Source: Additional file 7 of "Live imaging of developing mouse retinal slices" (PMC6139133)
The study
The authors develop a way to culture 200 µm vibratome slices of early postnatal mouse retina in agarose and film them in cross-section on an inverted confocal microscope. They use it to follow the nuclei of dividing retinal progenitor cells, whose position along the apical-basal axis of the tissue changes during the cell cycle (interkinetic nuclear migration), in wild-type and Cyclin D1 mutant retinae.

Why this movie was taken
It is the wild-type recording, made for comparison with a matching Cyclin D1 knockout movie. The retina is from a newborn (P0) mouse carrying the Fucci reporter Azami Green (AzG, green), which labels nuclei of cells in late S and G2 phase; cells in early S express it together with a second reporter that is not shown here. Single panel. Z-stacks 14.4 µm thick (6 images) were taken every 10 min for 750 min; the clock is printed in the frames. Scale bar 20 µm. Tissue layers and the apical side are not labelled in the frames.

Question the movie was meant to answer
How do AzG-labelled nuclei in a wild-type retina change position over time, and how fast?

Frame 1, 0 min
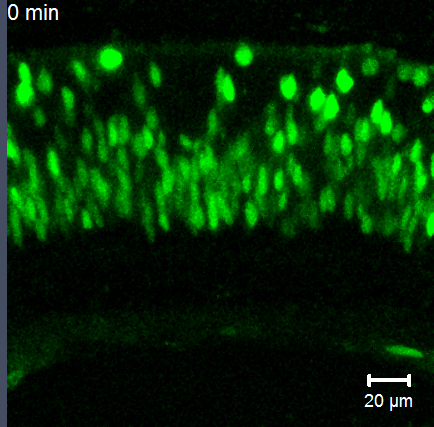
The newborn retina is still a growing epithelium, and its progenitors span the neuroblastic layer as thin cells whose nuclei move along the apical-basal axis with the cell cycle. In vertebrate retinas generally, nuclei replicate DNA away from the apical surface, move to it in G2, divide there, and return basally in G1. AzG reports part of that loop: it accumulates through S and G2, and its Fucci degron is normally destroyed around mitotic exit, so G1 progenitors and postmitotic neurons are dark. The recording will test how directly and how fast labelled nuclei travel, as the reference for the Cyclin D1 mutant.

Two large, round, intensely labelled cells sit against the upper edge, which identifies it as the probable apical surface; they look like cells rounded up for mitosis. Most AzG nuclei are slender, dimmer and crowded about 35–90 µm below it, consistent with S phase. Fewer, often brighter nuclei lie between, probably in G2, though one frame cannot give their direction. The unlabelled zone deeper still probably contains postmitotic amacrine and ganglion cells and their neurites. The flat labelled nucleus near the inner surface probably belongs to a cycling astrocyte or vascular cell.

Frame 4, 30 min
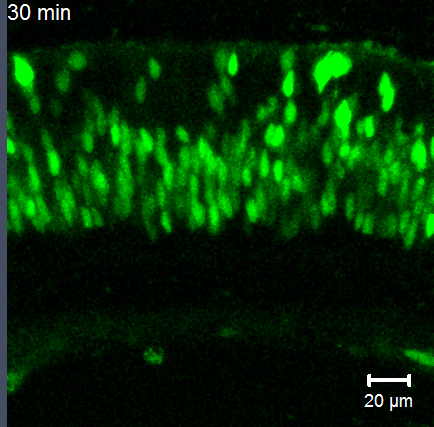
The brightest progenitors are now carrying their nuclei to the apical surface, which supports the earlier guess that they are in G2. The clustered bright nuclei climb roughly 10–20 µm in 30 min, about 0.4–0.7 µm/min, and now abut just under the surface, one trailing a tapered basal tail. Others rise about 10 µm, though one bright nucleus near the cluster holds its depth while a dimmer neighbour passes it. The crowded deeper nuclei, probably in S phase, show little net movement, so the climb is not slice drift. Actomyosin or microtubule motors could drive it, but the reporter cannot tell which.

The two round apical cells stay bright through 10 min and lose their signal by 20 min. Together with their mitotic shape, this fits degron-driven AzG destruction around mitotic exit, although I cannot resolve paired daughters and loss from the imaged volume remains possible. The flat cell at the inner surface has slid along it about 9 µm.

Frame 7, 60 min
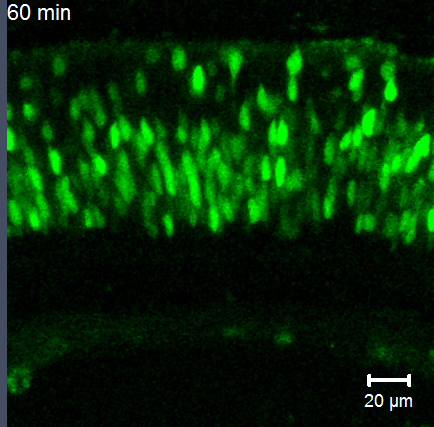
The first wave of progenitors has reached the apical surface, rounded up and lost AzG. The tapered cluster becomes two round cells pressed against the surface by 40 min; one loses its signal by 50 min and the other by 60 min. A third, near one end of the slice, goes from teardrop to rounded to dark over the same 30 min. This repetition strengthens the reading of mitosis followed by degron-driven AzG destruction (APC/C in other cells), though daughters remain unresolved. AzG probably fills these round cells because the nuclear envelope has broken down.

More nuclei follow. Two stacked in one column climb about 10–12 µm in 30 min (0.3–0.4 µm/min), in uneven steps, the leader moving as the dim nucleus above it disappears.

Brightness alone does not predict movement: two bright pairs in the mid-neuroblastic layer barely shift, probably in late S or early G2. The deeper crowd also shows little net movement. The flat inner-surface cell has left the field.

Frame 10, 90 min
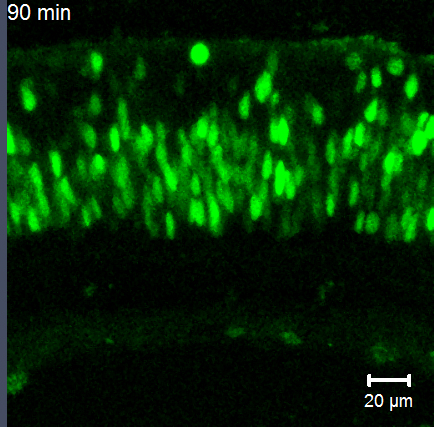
Progenitors make their final climb in bursts, then round up at the apical surface. One bright nucleus covers about 10 µm between 60 and 70 min (about 1 µm/min). It holds near that depth as a narrow spindle at 80 min and becomes a sphere roughly 9 µm wide by 90 min, probably by mitotic rounding and AzG release at envelope breakdown. Toward one end of the slice, another rises about 20 µm in 20 min and then slows, while the nucleus beneath it gains only about 6 µm. So the earlier 30-min averages understate peak speed. Each progenitor's switch-like timing suggests a cell-intrinsic G2 trigger, though passive crowding could contribute.

Three cells at the surface at 60 min have rounded by 70 min and lost AzG by 80 min, repeating the mitotic-exit pattern. No labelled nucleus makes a clear return trip, as expected if daughters are dark.

The bright mid-layer pair and the deeper crowd still show little net movement.

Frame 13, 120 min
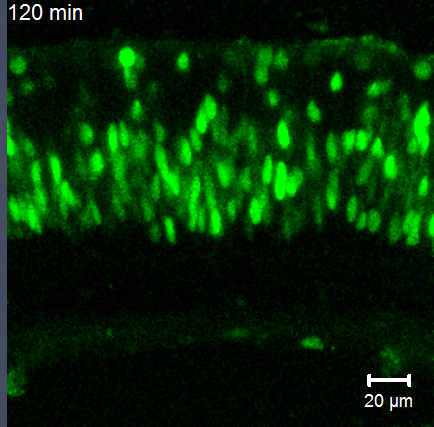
Progenitors continue the G2 climb and apical division, and closely packed neighbours still start separately. The sphere at the surface at 90 min persists at 100 min and is dark by 110 min, again fitting mitotic exit. A probable successor rises about 12 µm and then 14 µm in consecutive 10-min steps (up to about 1.4 µm/min). It is a bright spindle at the surface by 110 min and a sphere by 120 min, with a dimmer nucleus trailing beneath. Its sudden brightening makes this identity tentative.

In the mid-layer, one nucleus gains about 13 µm and overtakes a brighter neighbour that gains only 2 µm. The bright pair that had stalled also splits: one partner moves apically while the other stays. This weakens simple crowding pressure as the trigger and favours a cell-by-cell switch, probably linked to late-G2 kinase activity.

A small labelled nucleus appears near the vanished sphere at 120 min, probably from outside the imaged volume; I cannot call it a daughter. The deeper crowd still shows little net movement.

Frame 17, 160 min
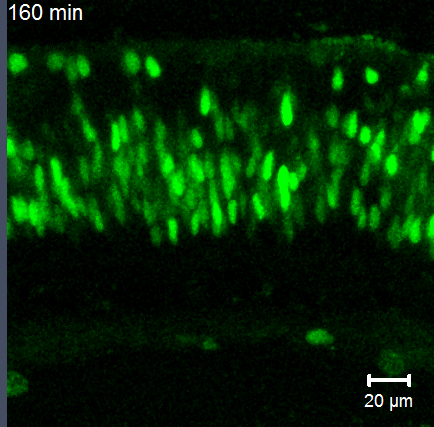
Late-G2 progenitors continue reaching the apical surface, but the journey is not always one uninterrupted climb. One nucleus rises only 1–2 µm from 120 to 130 min, then about 10, 7 and 4 µm in successive 10-min steps, passing a slower neighbour. It is round and dimmer near the surface by 160 min, probably as AzG spreads through the mitotic cell or begins to be degraded.

Elsewhere, a bright nucleus hovers about 15–20 µm below the surface for all 40 min while a deeper one passes it, climbing roughly 20 µm in 20 min, rounding and going dark by 160 min. Starting and sustaining the climb therefore seem separable: probably force generation or mechanical resistance differs between cells after G2 begins.

The sphere present at 120 min is dark by 140 min, again fitting mitotic exit. The partner that left the mid-layer pair stops, dims about 25 µm short of the surface and is gone by 140 min, so it probably left the imaged volume. Its stalled partner now departs, gaining about 13 µm between 130 and 160 min in steps of 3–5 µm. The deepest crowd still shows little net movement.

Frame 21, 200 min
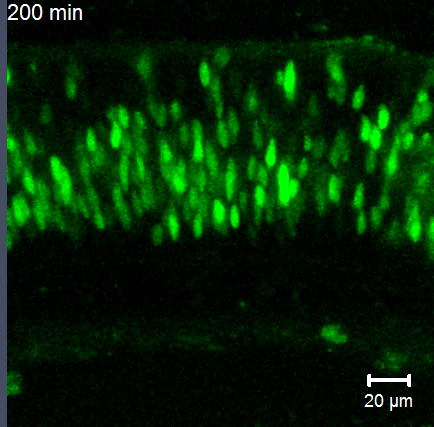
Progenitors keep reaching the apical surface and dividing, and their AzG now visibly fades rather than simply vanishing. Two nuclei side by side near the surface at 160 min merge into a broad bright body at 170–180, which is a dim, wider patch at 190 and dark by 200; two cells toward the other end also round, dim in place and disappear. This favours degron-driven destruction around mitotic exit over loss from the volume, since the tissue as a whole dims only slightly, though spread through the mitotic cell probably adds to it. Because two nuclei arrived together, the wide patch is probably two neighbouring mitoses rather than separating daughters.

Behind them, G2 nuclei climb at different paces. One gains only about 5–6 µm over 30 min, then 8 µm in the last 10; another covers 14 µm in uneven steps, while a third rises steadily at about 0.3 µm/min. A fourth climbs about 11 µm, overtaking a bright neighbour that gains 2–3 µm. Force or resistance therefore probably varies from cell to cell and over time.

One of the brightest nuclei, deep in the layer, barely moves, so AzG level still does not predict departure. Another labelled inner-surface cell slides about 7 µm.

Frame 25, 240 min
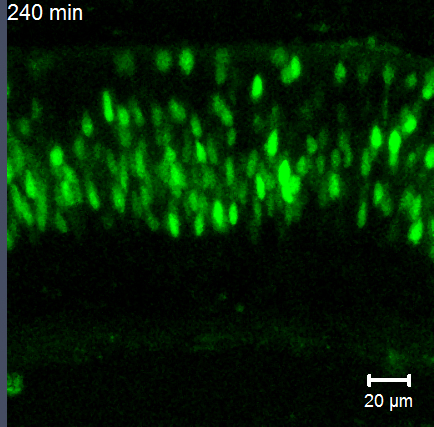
Progenitors now show their basal attachment while they round up. Two nuclei from a tight mid-layer trio climb about 27 and 23 µm in 30 min, 5–7 µm at first, then 12–16 µm between 210 and 220 min, before slowing near the surface. Around mitotic rounding both dim, and a thin AzG-filled process, at least 20 µm long, appears beneath one at 230 min and beneath the other at 240 min. This strengthens the idea that envelope breakdown releases AzG into the cytoplasm, so dimming need not mean degradation. These cells probably keep a basal process into mitosis, as radial progenitors do elsewhere. The third nucleus of the trio barely moves, again favouring cell-by-cell control.

Another bright nucleus holds, gains about 10 then 4 µm, and stalls. The deep layer is no longer uniformly still: one nucleus leaves its deeper neighbour and rises about 15 µm in 40 min, though the brightest nucleus there stays put.

The inner-surface cell broadens, fades and is gone by 230 min; division or departure from the volume could explain it.

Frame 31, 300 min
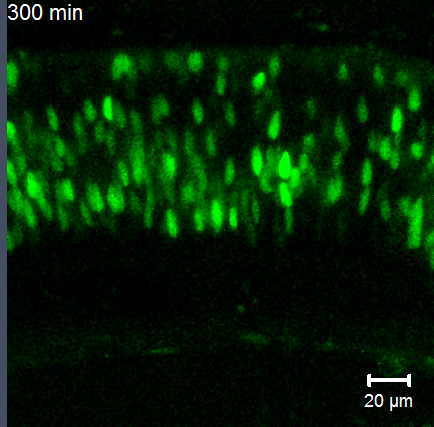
Progenitors finish mitosis beside G2 cells that pause for long periods. The AzG-filled basal process beneath one rounded cell fades along with its body by 260 min, suggesting that AzG is released into the whole cell and then destroyed. Two adjoining apical cells are round by 280 min, but one is dark by 290 and the other by 300. Elsewhere, an apical sphere broadens into a faintly two-lobed patch by 300 min, possibly separating daughters or overlapping cells.

The climb combines creeping, waiting and bursts. One bright nucleus creeps about 11 µm in the hour (0.2 µm/min). Its neighbour holds for 40 min, then gains about 11 µm in 20. Another stays 16–19 µm below the surface while a dimmer nucleus rises about 15 µm in 10 min past it. G2 therefore permits movement without setting a fixed pace.

Four bright nuclei at the deep edge remain essentially still, arguing against tissue drift. A thin labelled nucleus slides along the inner surface, probably an astrocyte or vascular cell.

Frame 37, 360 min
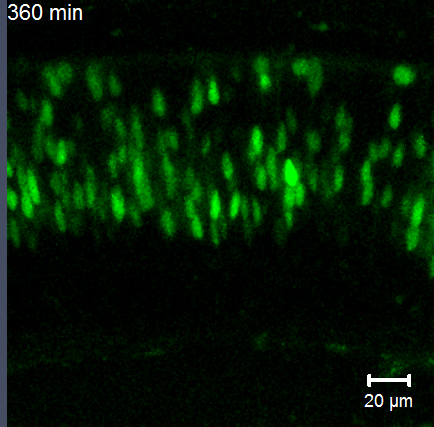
Progenitors that had paused in G2 now finish the trip, so waiting delays mitosis rather than cancelling it. The bright nucleus that had hovered below the surface holds until 320 min, then joins the surface by 330. Two adjoining round bodies lie there at 340 and have faded or gone by 360. A dimmer nucleus was already beside it, so these are probably two neighbouring progenitors rather than resolved daughters.

Pace still differs between neighbours. One bright nucleus waits about 10–20 min, then jumps roughly 13 µm from 320 to 330; it rounds by 350 and is still bright at 360. The nucleus behind it creeps about 15 µm over the hour. Another climbs nearly 30 µm in 50 min. Force or resistance therefore probably changes within each cell.

The lobed patch at 300 min is lost by 310, and a sphere bright at 340–350 is dark by 360, again fitting mitotic exit. The brightest deep nucleus shifts 3–4 µm basally. The apical surface sinks about 2 µm over the same hour while nuclei at the deep edge move 1–5 µm the other way, so the layer is shortening slightly or the imaged plane is changing; a shift this small is not a clear basal return.

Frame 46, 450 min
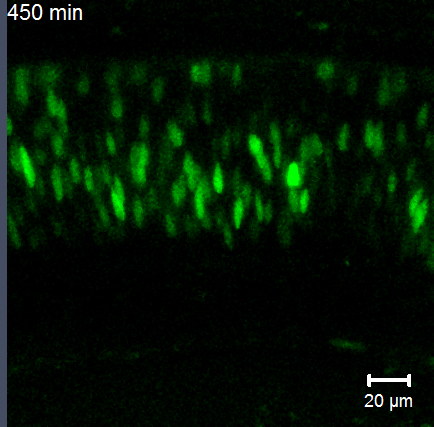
Progenitors continue to climb in G2, and one now makes a nearly complete apical run inside this interval. Its nucleus rises about 10 µm by 380 min, then 12–13 and 10 µm in successive 10-min steps (up to about 1.3 µm/min), slows, rounds at the surface by 420 and is dark by 430. The nucleus behind it gains at most about 8 µm and then slips partly back, so a neighbour's departure does not by itself draw it apically.

A labelled nucleus can also reverse without dividing. The brightest mid-layer nucleus shifts about 8 µm apically by 380 min, then drifts back to its starting depth by 450 while nearby deep nuclei do not follow this path. Passive displacement or an unbalanced motor pull could explain this; it is not a postmitotic return.

One deep nucleus waits until about 420 min, then rises roughly 10 µm, leaving its partner behind. At the surface, a rounded cell widens to about 13 µm by 440 and fades by 450, possibly separating daughters.

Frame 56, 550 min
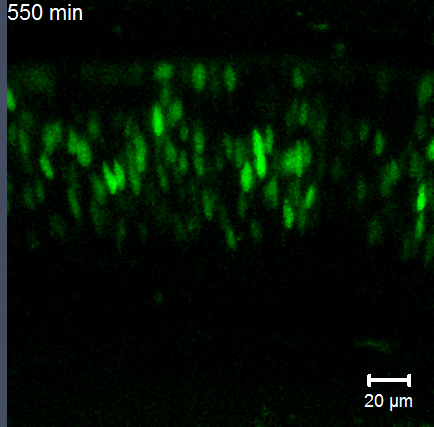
Progenitors are still completing the G2 climb, and one now makes the longest continuous run so far. A bright mid-layer nucleus rises about 50 µm in 50 min, never pausing on the way: three steps of 8–11 µm, then 17 µm between 480 and 490 (1.7 µm/min), then a slow final approach. It joins a dimmer nucleus at the apical surface by 500 min, and the two form a broad body that dims by 530. The late surge suggests active, probably motor-driven, force that rises before mitosis. By 550 two narrower labelled bodies lie nearby; both fit nuclei that had just climbed there, one by about 18 µm in the last 10 min, so they are probably new arrivals rather than daughters.

Other progenitors wait first. One gains only about 3 µm by 480, then climbs roughly 27 µm and is round by 550, with another bright nucleus following. A deeper nucleus gains little until 530, then rises about 10 µm, while the long bright nucleus beside it holds its depth throughout.

At the surface, another rounded cell widens to about 13 µm at 480 and is gone by 500, again possibly separating daughters. The brightest mid-layer nucleus dims without reaching the surface, so departure from the volume is likelier than mitotic exit. The thin inner-surface cell slides about 13 µm.

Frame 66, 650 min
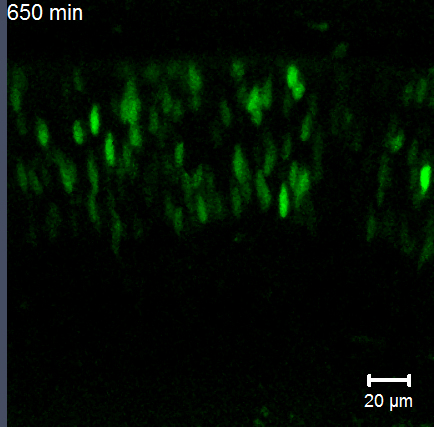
Progenitors keep feeding apical mitoses, and the fastest climbs again come late and abruptly. One bright nucleus gains about 17 µm from 550 to 600 min, then about 19 µm in the next 10 (1.9 µm/min), rounds at the surface by 630 and has dimmed by 640. Two adjoining bodies occupy that spot at 650; two nuclei stacked below at 640 have left their places, and the lower must have climbed about 18 µm in 10 min to get there, so these are probably new arrivals rather than daughters. Another nucleus creeps about 5 µm in 30 min, then rises 13 µm in the next 10; a patch there, about 17 µm wide at 620, fades by 630, probably two neighbouring mitoses.

In the mid-layer cluster, a deeper nucleus overtakes its leader, covering about 50 µm in 100 min against 25, again favouring cell-by-cell force.

G2 nuclei can also stop partway: a bright pair separates, and its leader gains about 25 µm by 600, then holds nearly 30 µm short of the surface. The brightest nucleus at the deep edge shifts only about 6 µm, and I see no labelled basal return.

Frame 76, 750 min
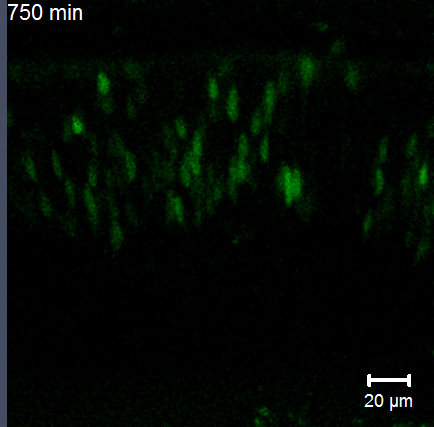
Progenitors are still cycling through late-G2 ascent and apical mitosis as the recording ends. One bright nucleus waits about 20 µm below the surface until 670 min, rises about 13 µm by 710 at an even 0.3 µm/min, then dims near the surface and is gone by 750. Another fills a broad round cell at 720 and has lost AzG by 730, again fitting mitotic exit.

Pace remains a property of each cell. One nucleus climbs about 30 µm over the 100 min (0.3 µm/min), passing a neighbour that gains only about 3 µm. The brightest nucleus of the central deep group finally departs, rising about 23 µm between 670 and 710 while the cells beside it stay put; it then shrinks and fades partway up, so it probably leaves the imaged volume. A third creeps, then gains about 21 µm between 720 and 740; by 750 it is a rounded apical cell trailing a faint basal process, supporting attachment during mitosis.

Even stationary nuclei dim, so bleaching or focus drift probably contributes and late fading alone cannot indicate AzG destruction. I still see no sustained labelled basal return, consistent with G1 daughters being dark.

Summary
Retinal progenitors span the neuroblastic layer, and their nuclei move along it with the cell cycle. AzG accumulates through S and G2, so the crowded, dim, slow nuclei deep in the layer are probably mostly in S phase, while those that climb are in G2. From 0 to 60 min the first bright nuclei rose, rounded at the probable apical surface and lost AzG, usually within 10–40 min of arriving. That fits mitosis followed by degron-driven AzG destruction, although paired daughters were never resolved.

The sequence recurred to the end, with neighbours starting separately. Some nuclei paused below the surface, then finished (120–160 and 300–360 min). One ran about 50 µm without stopping (450–500 min). One drifted about 8 µm apically and back without dividing (360–450 min). Between about 200 and 450 min the apical surface sank some 6–8 µm while the deep edge of the AzG layer stayed nearly still, so the layer shortened or the imaged plane shifted. Actomyosin or microtubule motors could power the climb; this reporter cannot tell which. In zebrafish retina, inhibiting myosin II abolished the rapid apical migrations (PMC2791877).

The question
The movie answers this partly. Labelled nuclei with clear net travel move apically, in creeping, waiting and bursts. Slow climbs run at about 0.2–0.4 µm/min; bursts reach about 1–2 µm/min, as at 60–70, 210–220, 380–400, 480–490 and 600–610 min. The 450–500 min run averaged 1 µm/min, with single steps from 0.4 to 1.7 µm/min. Many deeper nuclei show little net movement for hours. Ten-minute sampling may hide faster steps, and followed identities are sometimes tentative in this crowded volume.

The basal return is not answered: AzG is lost around mitotic exit, so G1 daughters are dark. Nor does this movie alone show how the Cyclin D1 mutant differs.

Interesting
1. Nuclei in neighbouring cells overtake one another, and some stop 15–30 µm below the surface (160, 300, 650 min). Motor force or mechanical resistance may be set cell by cell after G2 begins. I am confident of the uneven pace, not its cause. Faster volumetric imaging with sparse membrane label, a CDK1 activity sensor and myosin or dynein inhibition would test it.

2. A thin AzG-filled process hangs beneath some rounding cells (230–240 min, faintly at 750). They probably keep a basal process into mitosis, filled by AzG when the envelope breaks down. I am fairly confident. Membrane and nuclear-envelope reporters would show the timing and whether one daughter inherits the process.

3. Labelled nuclei look sparser by 750 min, but the whole layer is then about six-fold dimmer and even the background of the unlabelled zone has fallen, so bleaching or focus drift accounts for much of it. Fewer cells may also be entering S phase, through normal cell-cycle exit or culture stress; this movie cannot separate them. EdU pulses and caspase staining in imaged and unimaged slices would.

